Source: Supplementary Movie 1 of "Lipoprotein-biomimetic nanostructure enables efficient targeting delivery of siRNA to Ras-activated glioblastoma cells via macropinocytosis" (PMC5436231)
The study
The authors build CaP-rHDL, a calcium phosphate core that can carry siRNA, coated with lipid and apolipoprotein E3. They test whether and how glioblastoma cells take it up, and whether Ras activity and macropinocytosis matter.

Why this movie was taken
It is a live view of patient-derived glioblastoma initiating cells (GICs), grown as spheres, with the nanoparticle added directly to the dish (DMPC 20 µg/ml). No inhibitor or knockdown is mentioned. Single panel: transmitted-light brightfield overlaid with red fluorescence (labelled Alexa Fluor 568). Red reports DiI, a lipophilic dye in the particle's lipid membrane; it does not label siRNA. Confocal system, 10x magnification, constant exposure. Scale bar 100 µm. Timing is unsure: the methods say one image every 6 min and the caption says 10 h of incubation, but the printed clock runs from 0 to 12:00.724 and its format looks like minutes and seconds.

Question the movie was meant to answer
Does the red nanoparticle signal associated with the GIC spheres change over time, and if so, where and how?

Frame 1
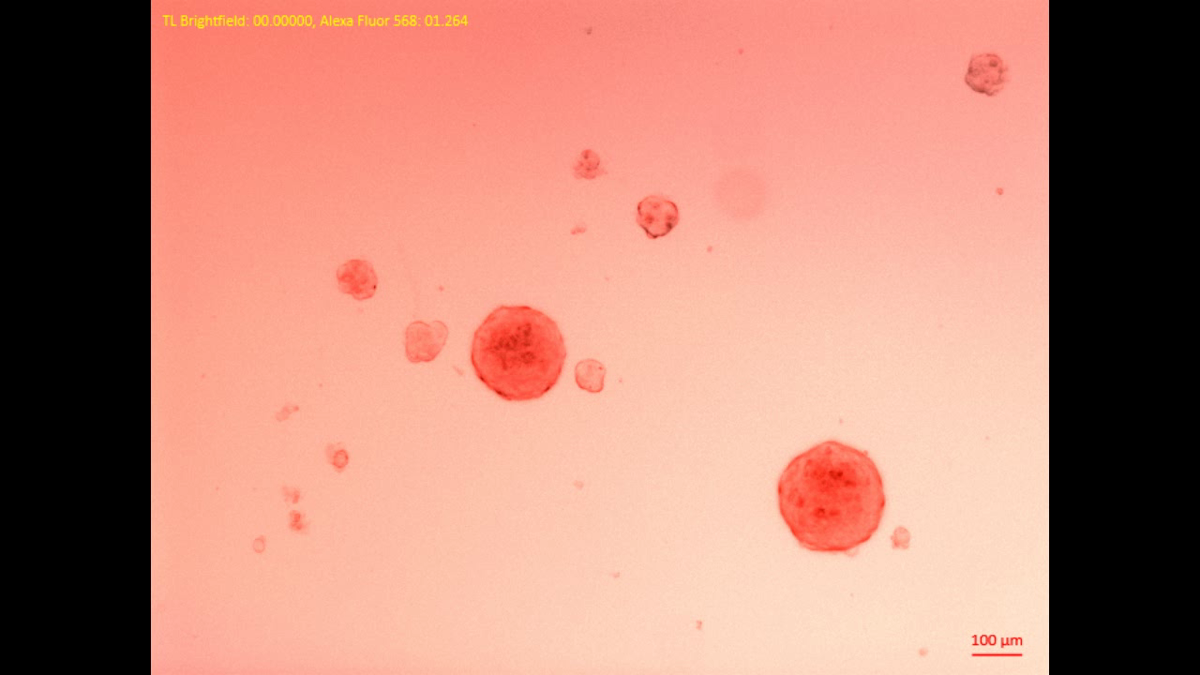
Glioblastoma initiating cells grow here as free-floating spheres: two compact ones about 210 and 240 µm across, plus small clusters and probably single cells or fragments. In such spheres, outer cells meet the medium directly, while inner cells receive large cargo only through narrow gaps between neighbours. The added particle carries apolipoprotein E3, which drives LDL-receptor endocytosis of other lipid nanoparticles in glioblastoma cells (PMC5609152) and also binds heparan sulfate proteoglycans. Ras-active tumour cells can also engulf fluid by macropinocytosis, in which actin-driven ruffles close into large vesicles. The movie asks whether cell-associated DiI rises with exposure, and whether it stays at the rim or spreads inward; without an inhibitor, it cannot by itself identify the route.

At the start, DiI cannot yet be assigned to cells. The signal over the medium is at the display ceiling across almost the whole field, and spheres and clusters lie within the same haze, so nothing shows that particles have already bound. Free particles in the fluid would produce this, as would stray fluorescence or excess detector gain. The shading across the medium comes mainly from uneven transmitted light. The dark interior patches may be dense or dying cells blocking that light, so they are not evidence of uptake. DiI reports particle lipid, and at 10x surface-bound and internalised particles cannot be separated.

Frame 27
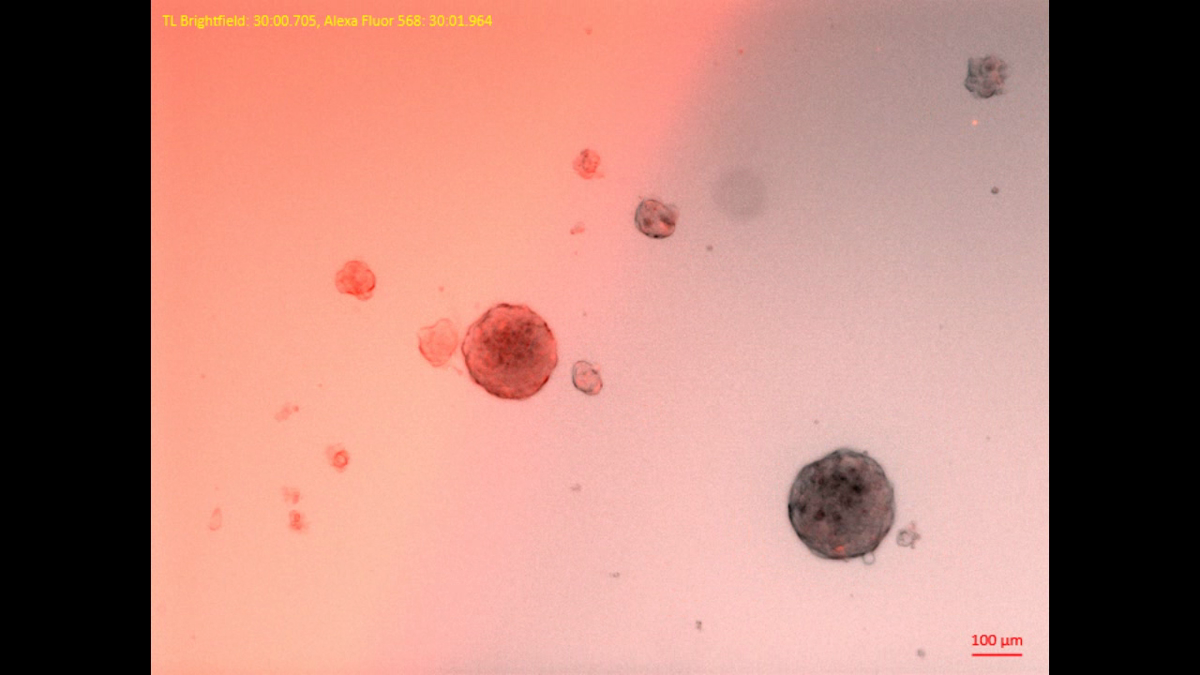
Over the first 30 minutes, the glioblastoma spheres show no steady rise in DiI. The sphere-wide signal falls in the larger, outlying sphere by 6 minutes and in the central sphere by 12, then partly recovers, while the medium signal drops sharply across one side by 30 minutes. Cells would be unlikely to lose and regain particle lipid so fast, so free particles mixing and settling, or uneven detection and display, probably dominate. Most of the initial sphere-wide signal therefore cannot be taken as bound or internalised particles.

With that haze reduced, the outlying sphere retains a small DiI focus near its edge, faintly visible since 6 minutes, and a smaller cluster keeps local patches. These are better candidates for particle capture by exposed cells, though surface aggregates would look the same.

A small cluster has come to abut the central sphere, probably by drift; fusion is not shown. The clock's six-minute steps support a minutes-and-seconds reading.

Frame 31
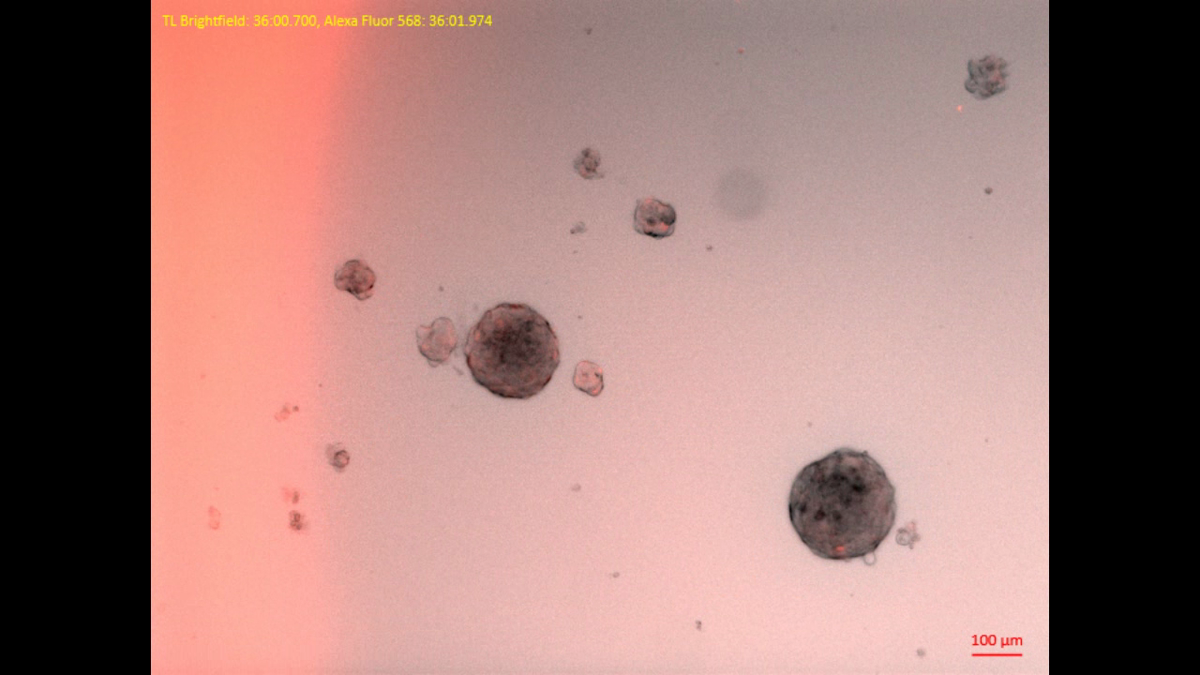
Exposed cells of the central sphere and nearby small clusters now hold DiI as discrete foci, the pattern expected if particles bind to or enter scattered outer cells first. The sphere's broad signal fades as the bright haze retreats past it, leaving small spots mostly near its margin. The clusters on either side keep local patches, and the outlying sphere keeps its single focus. Signal that survives the loss of haze is probably cell-associated, but these foci may have been unmasked rather than newly formed, and surface aggregates remain possible. The dark sphere centre shows no clear DiI, though dense tissue could hide it.

The haze edge moved several hundred micrometres in six minutes, much too far for particle diffusion, while the spheres barely shifted. Flow above them or a detection or display effect is more plausible than cellular clearance. A narrow gap now separates the neighbouring cluster from the central sphere, so they are close but not joined.

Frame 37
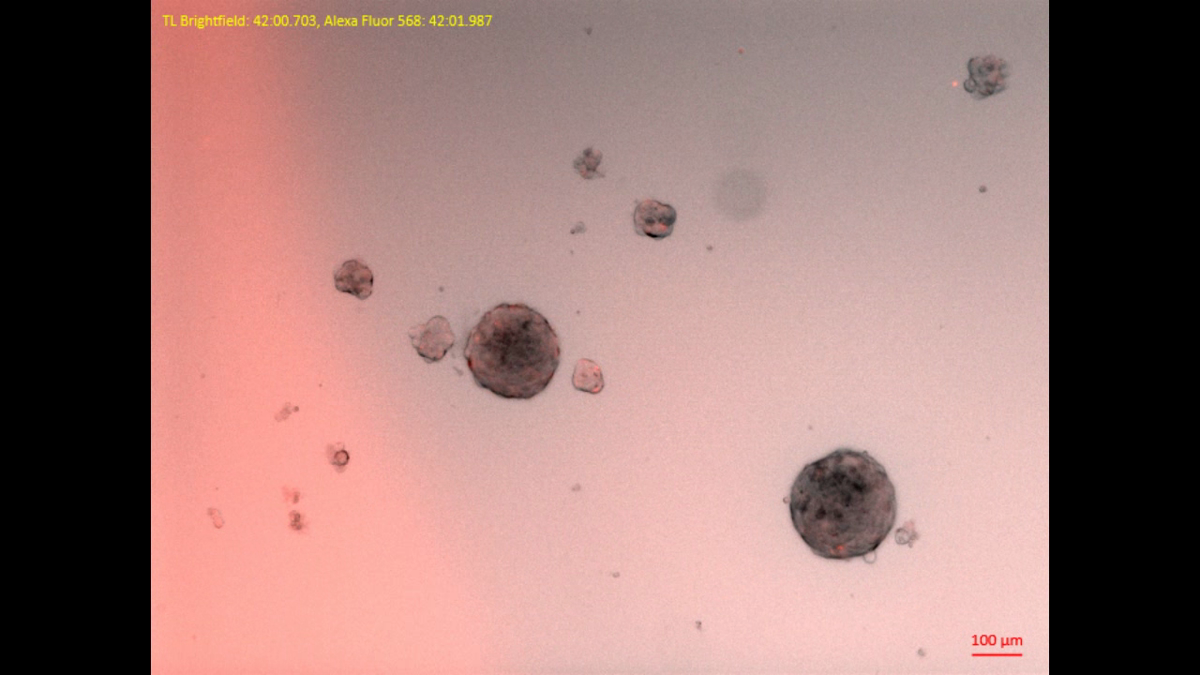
The glioblastoma cells keep their DiI foci while the signal in the surrounding medium rearranges again, which strengthens the case that these foci travel with cells rather than with free particles. Spots persist around the central sphere's margin, in the small clusters flanking it, and at the edge of the outlying sphere. One spot on the central sphere's flank looks slightly clearer, but a single step cannot show net accumulation. Neither large sphere shows DiI spreading inward, so any capture so far is best detected in exposed cells.

The bright haze pulls back on one side but extends on the other, becoming slanted. Bulk flow of particle-rich medium could do this, though an optical or display effect remains possible. A bright speck beside the far cluster shifts by about 50 µm without joining it, probably a drifting particle aggregate.

The cluster beside the central sphere moves slightly away and changes outline, through cell rearrangement or simply rolling, so no fusion is under way.

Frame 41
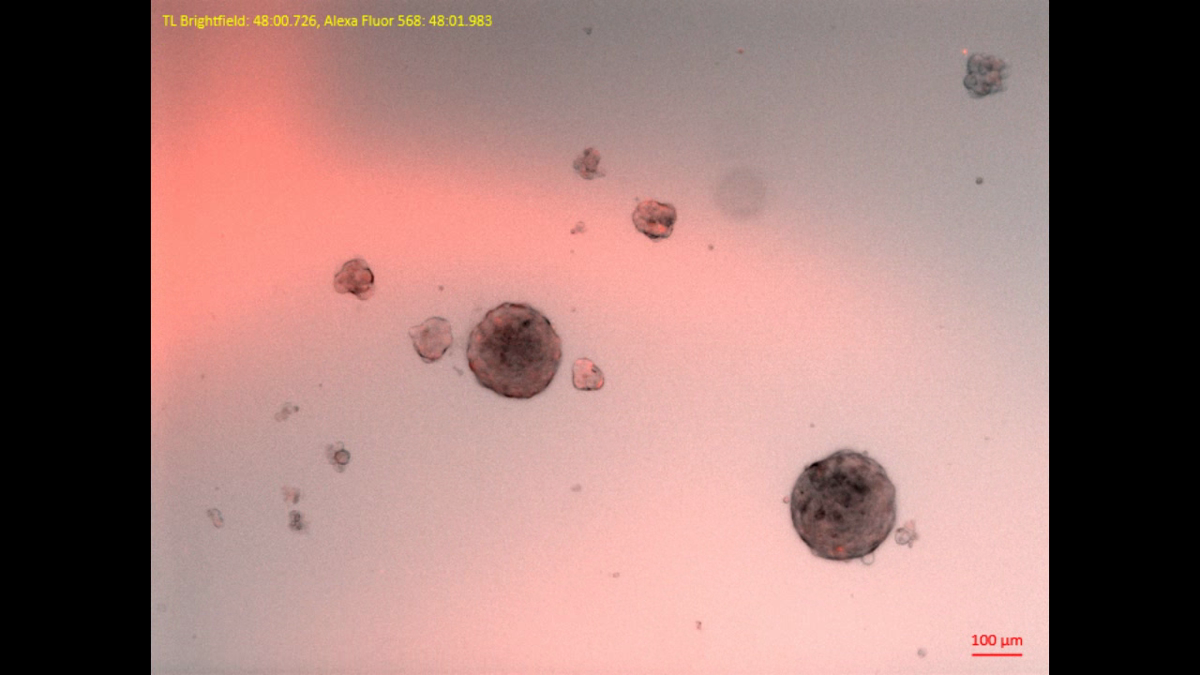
The glioblastoma cells still hold DiI mainly as small foci at exposed surfaces, with no clear net gain over these six minutes. The medium haze has swung off the scattered small clusters and now crosses the central sphere, so it offers a comparison. Uncovered, most of those clusters look grey, and only one keeps a weak local signal. Their earlier tint was therefore mostly medium signal, and they have captured little detectable particle, perhaps because some are dying cells or debris.

The central sphere and the clusters beneath the haze look redder, which need not mean uptake. The sphere's marginal spots and the outlying sphere's focus persist without visible inward spread, fitting particles retained on or in outer cells.

Such a large rearrangement again favours flow or an optical effect over cell activity. The bright speck moves about 70 µm around the far cluster, so it remains unattached or only loosely held.

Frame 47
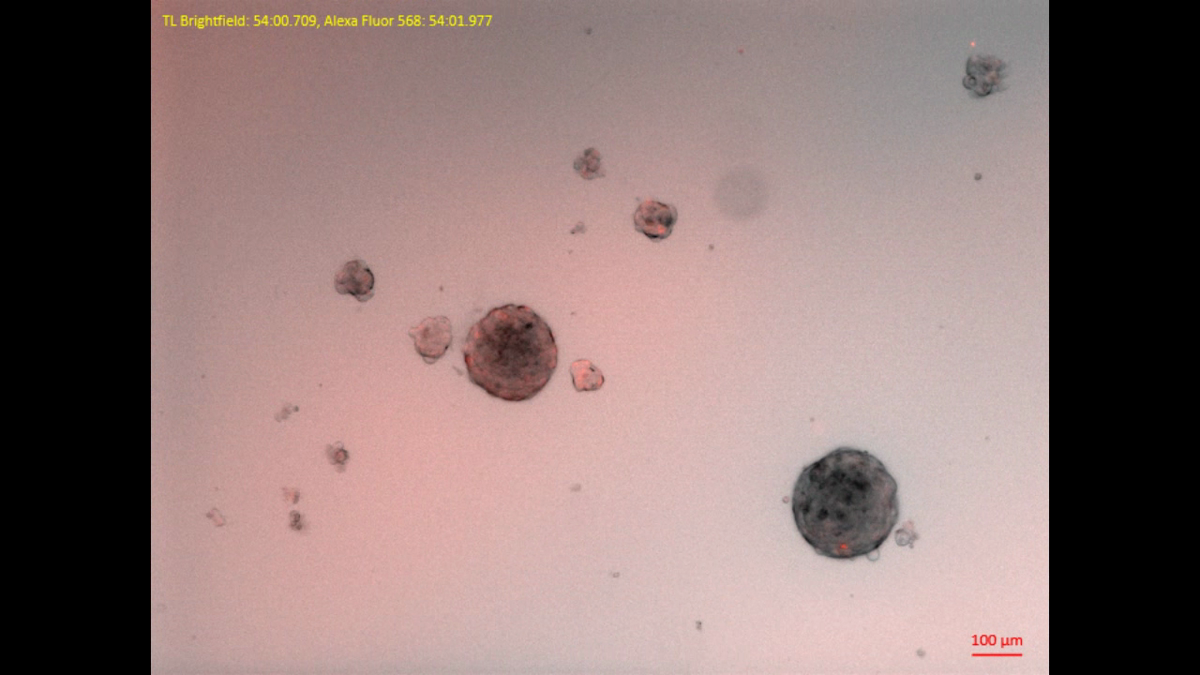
The glioblastoma cells keep their DiI in discrete patches as the overlying haze thins, so the two large spheres separate more clearly. The outlying sphere loses almost all its broad tint in six minutes yet keeps its edge focus, now sharper. That pattern fits particles held on or in a few exposed cells, with most of the sphere's earlier tint coming from the medium. The sharper focus could reflect added particles, but lower background or a slight turn of the sphere would do the same.

The central sphere shows several distinct spots along its margin and over its near-edge surface, more visible than before. This is suggestive of growing capture by outer cells, though haze still lies around it and its centre shows no clear DiI.

Small clusters differ: those flanking the central sphere and one farther out keep local signal, while another, red under the haze, turns mostly grey, so it had captured little. The bright speck stays beside the far cluster, shifting about 20 µm.

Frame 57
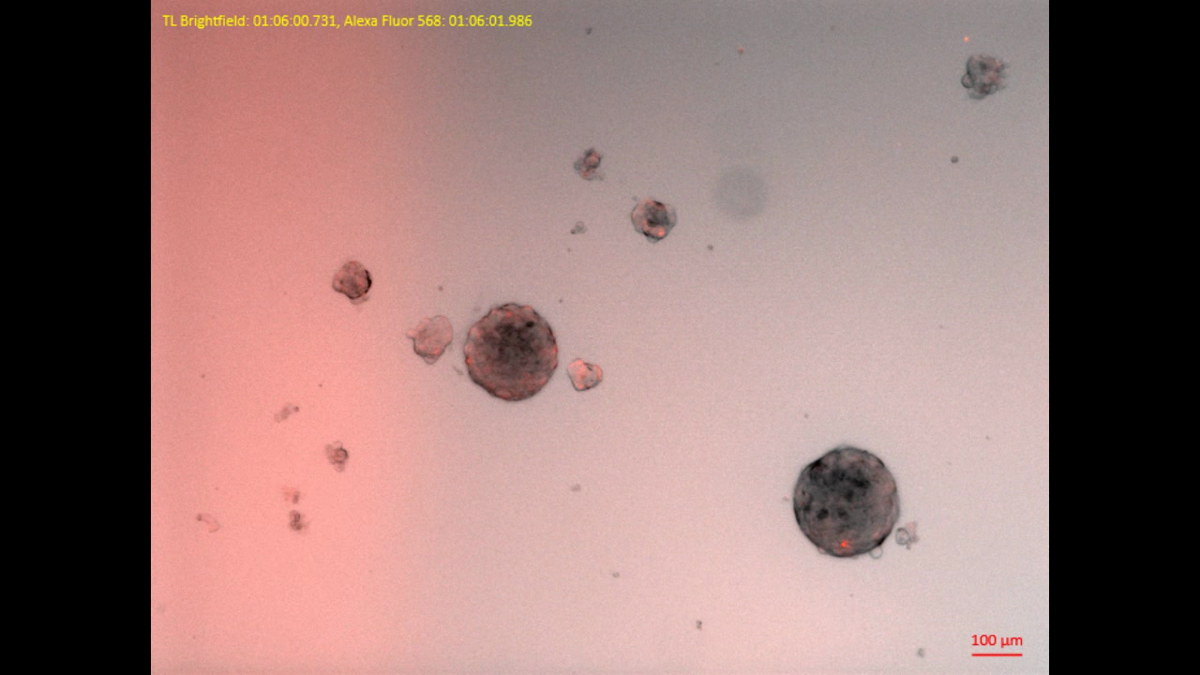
The outer glioblastoma cells keep their DiI foci while the medium around them clears, the best evidence so far that the particles are held by cells. The central sphere, now almost free of haze, still has bright spots around its margin and a patchy lower flank. Two small clusters beyond it show clearer local foci, and the outlying sphere's edge focus looks brighter and more compact. Lower background cannot easily brighten a focus, so slow build-up in a few exposed cells is plausible, though rotation or refocusing could mimic it. Neither sphere's dark centre gains clear DiI.

The haze first evens out, then gathers into a broad band over the scattered clusters. Most of these stand out no more than the medium, confirming weak capture. The band's sharp edge again argues against a cellular cause.

An elongated fragment shifts and uncurls, through cell movement or passive rolling.

The clock now shows hours, so the final 12:00.724 probably means 12 hours.

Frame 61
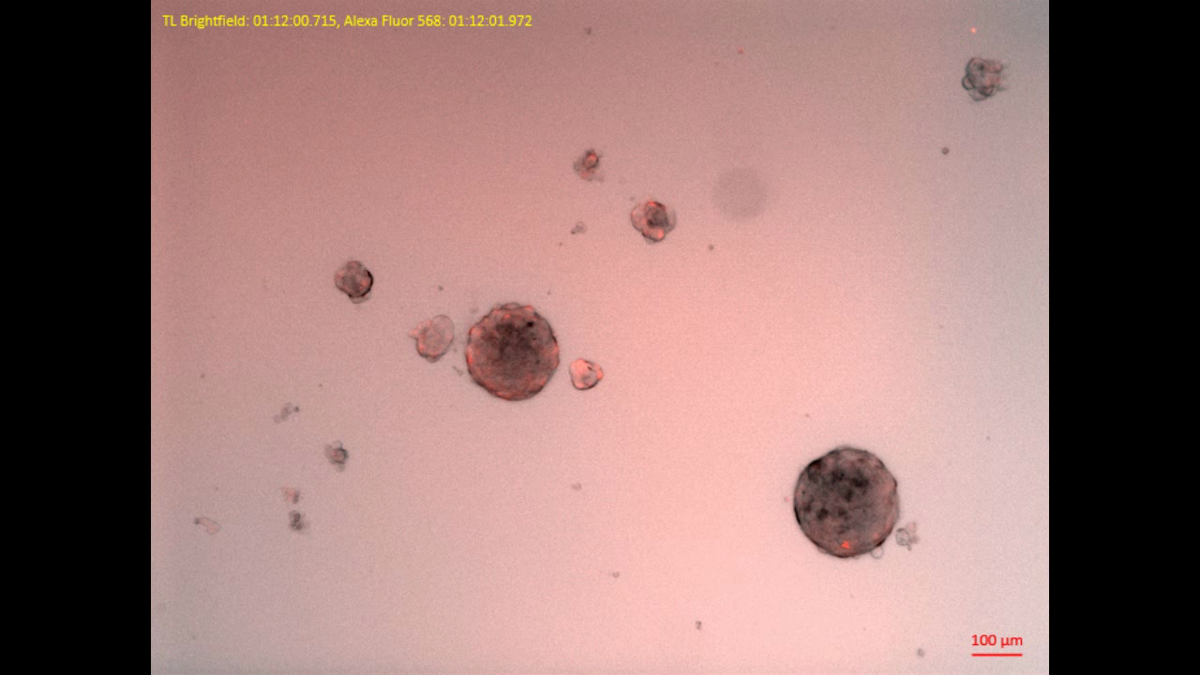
The glioblastoma cells that hold DiI still hold it as the haze moves off the scattered clusters and over the space between the two large spheres. This reversal gives a cleaner test of capture. The cluster beside the central sphere now shows fine foci that the haze had partly hidden, and the sphere's adjoining margin keeps its beaded spots, as expected for particles on or inside outer cells. Of the smallest clusters, one keeps a local tint and another shows a faint central spot, but the rest turn grey, so capture differs between cell groups, perhaps with viability.

The outlying sphere's focus keeps about the same peak even as the haze over that sphere rises, so it stands out about one-sixth less from its surroundings. This weakens my earlier suggestion of build-up there; slight rotation, refocusing or fluctuation fits better. Neither sphere's dark centre gains DiI beyond the added haze.

Six minutes are again too short for cells to cause such a large shift in medium signal. The speck by the far cluster moves about 20 µm and remains separate.

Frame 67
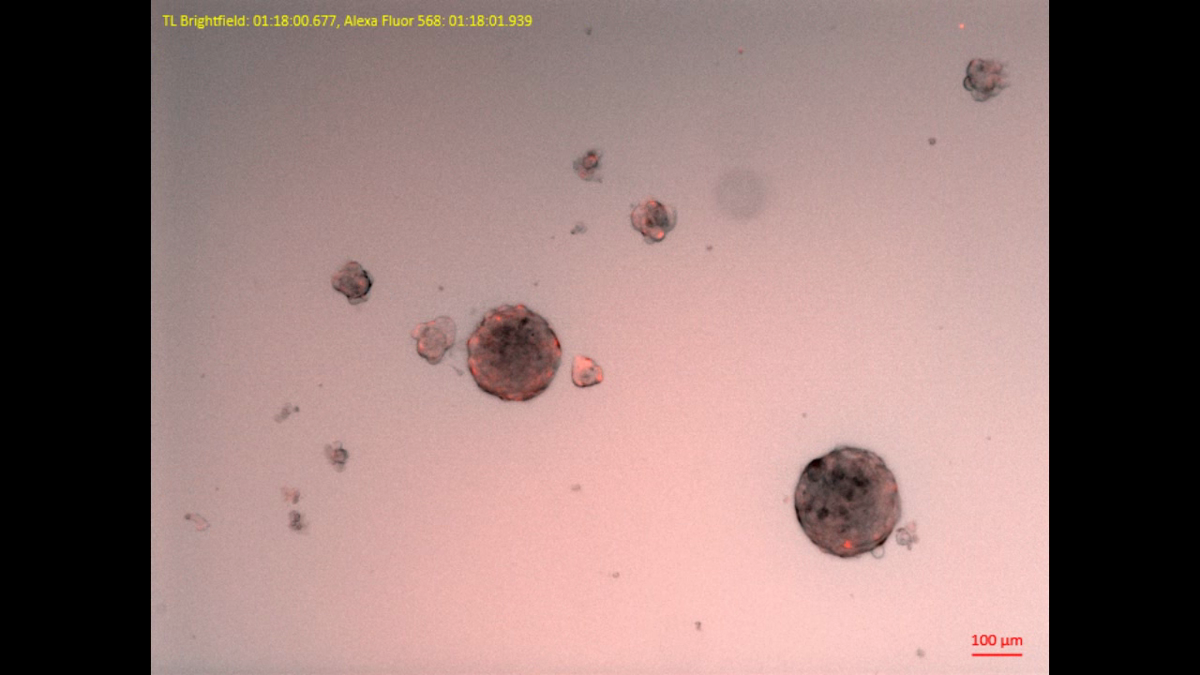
The outer cells of the central glioblastoma sphere keep their DiI as the haze drops away, leaving a beaded rim around a darker middle. The rim spots stand out more clearly, especially on the side facing the neighbouring cluster, while the broad tint over the sphere fades. This fits particles held on or in exposed cells, with limited access inward, but lower background may explain the contrast, so a net gain is unproven. The outlying sphere's focus holds steady, and a second small patch has become clear on its margin facing away from the central sphere, so capture there is no longer confined to one spot.

The two clusters beside the central sphere, on the side away from the outlying sphere, become more lobed, perhaps as cells bulge or rearrange, though rolling could look similar.

The bright speck and a dark particle near the far cluster drift about 25–35 µm in roughly the same direction, suggesting weak flow. The haze shifts much farther, so my earlier flow explanation weakens and an optical or display effect gains weight, although flow could be faster above these particles.

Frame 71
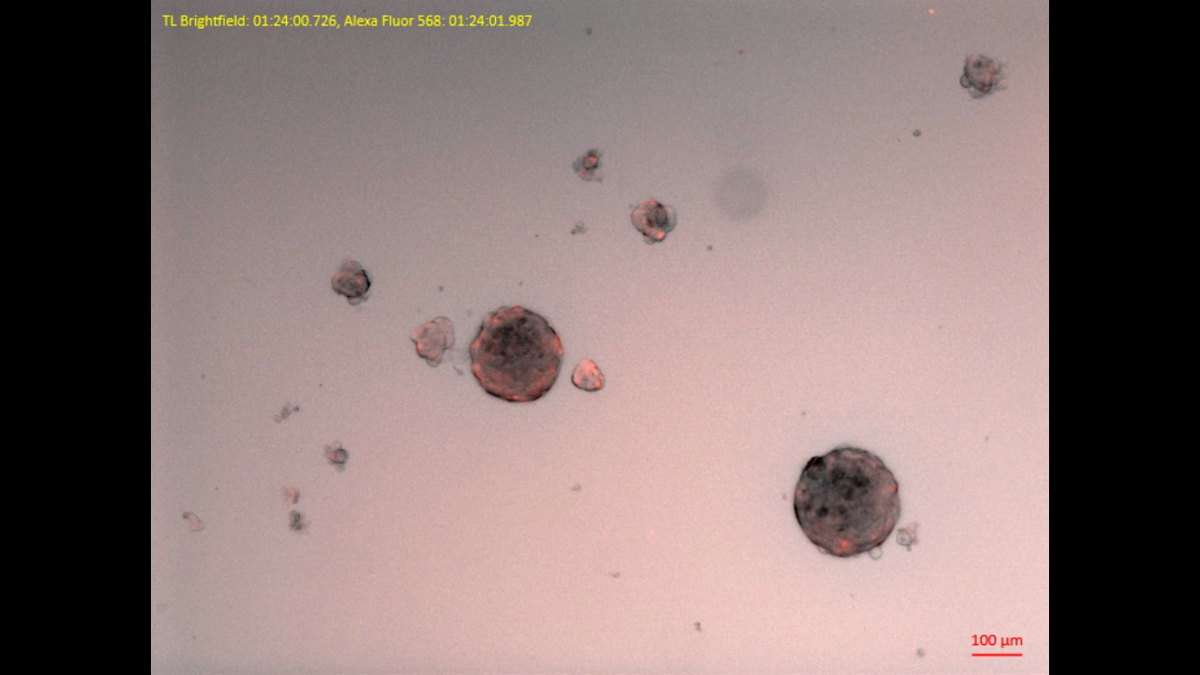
The central sphere's outer cells keep their DiI as the surrounding haze fades, and the spots now pass a simple test of attachment. The whole sphere shifts by about 5 µm, and its beaded rim moves with it in nearly the same arrangement, as expected for particles on or inside outer cells. One patch facing the small neighbouring cluster looks slightly fuller, and that cluster rounds up while keeping its bright spots. Both changes could come from slight turning, so they do not show net gain.

The outlying sphere's focus also persists, a little dimmer, and neither dark centre gains clear DiI. The far cluster looks faintly tinted although the medium around it darkens, a hint of capture that needs to last before it counts.

The bright speck drifts about 65 µm away from that cluster, with a dark particle moving about half as far the same way. It is therefore unattached, unlike the rim spots.

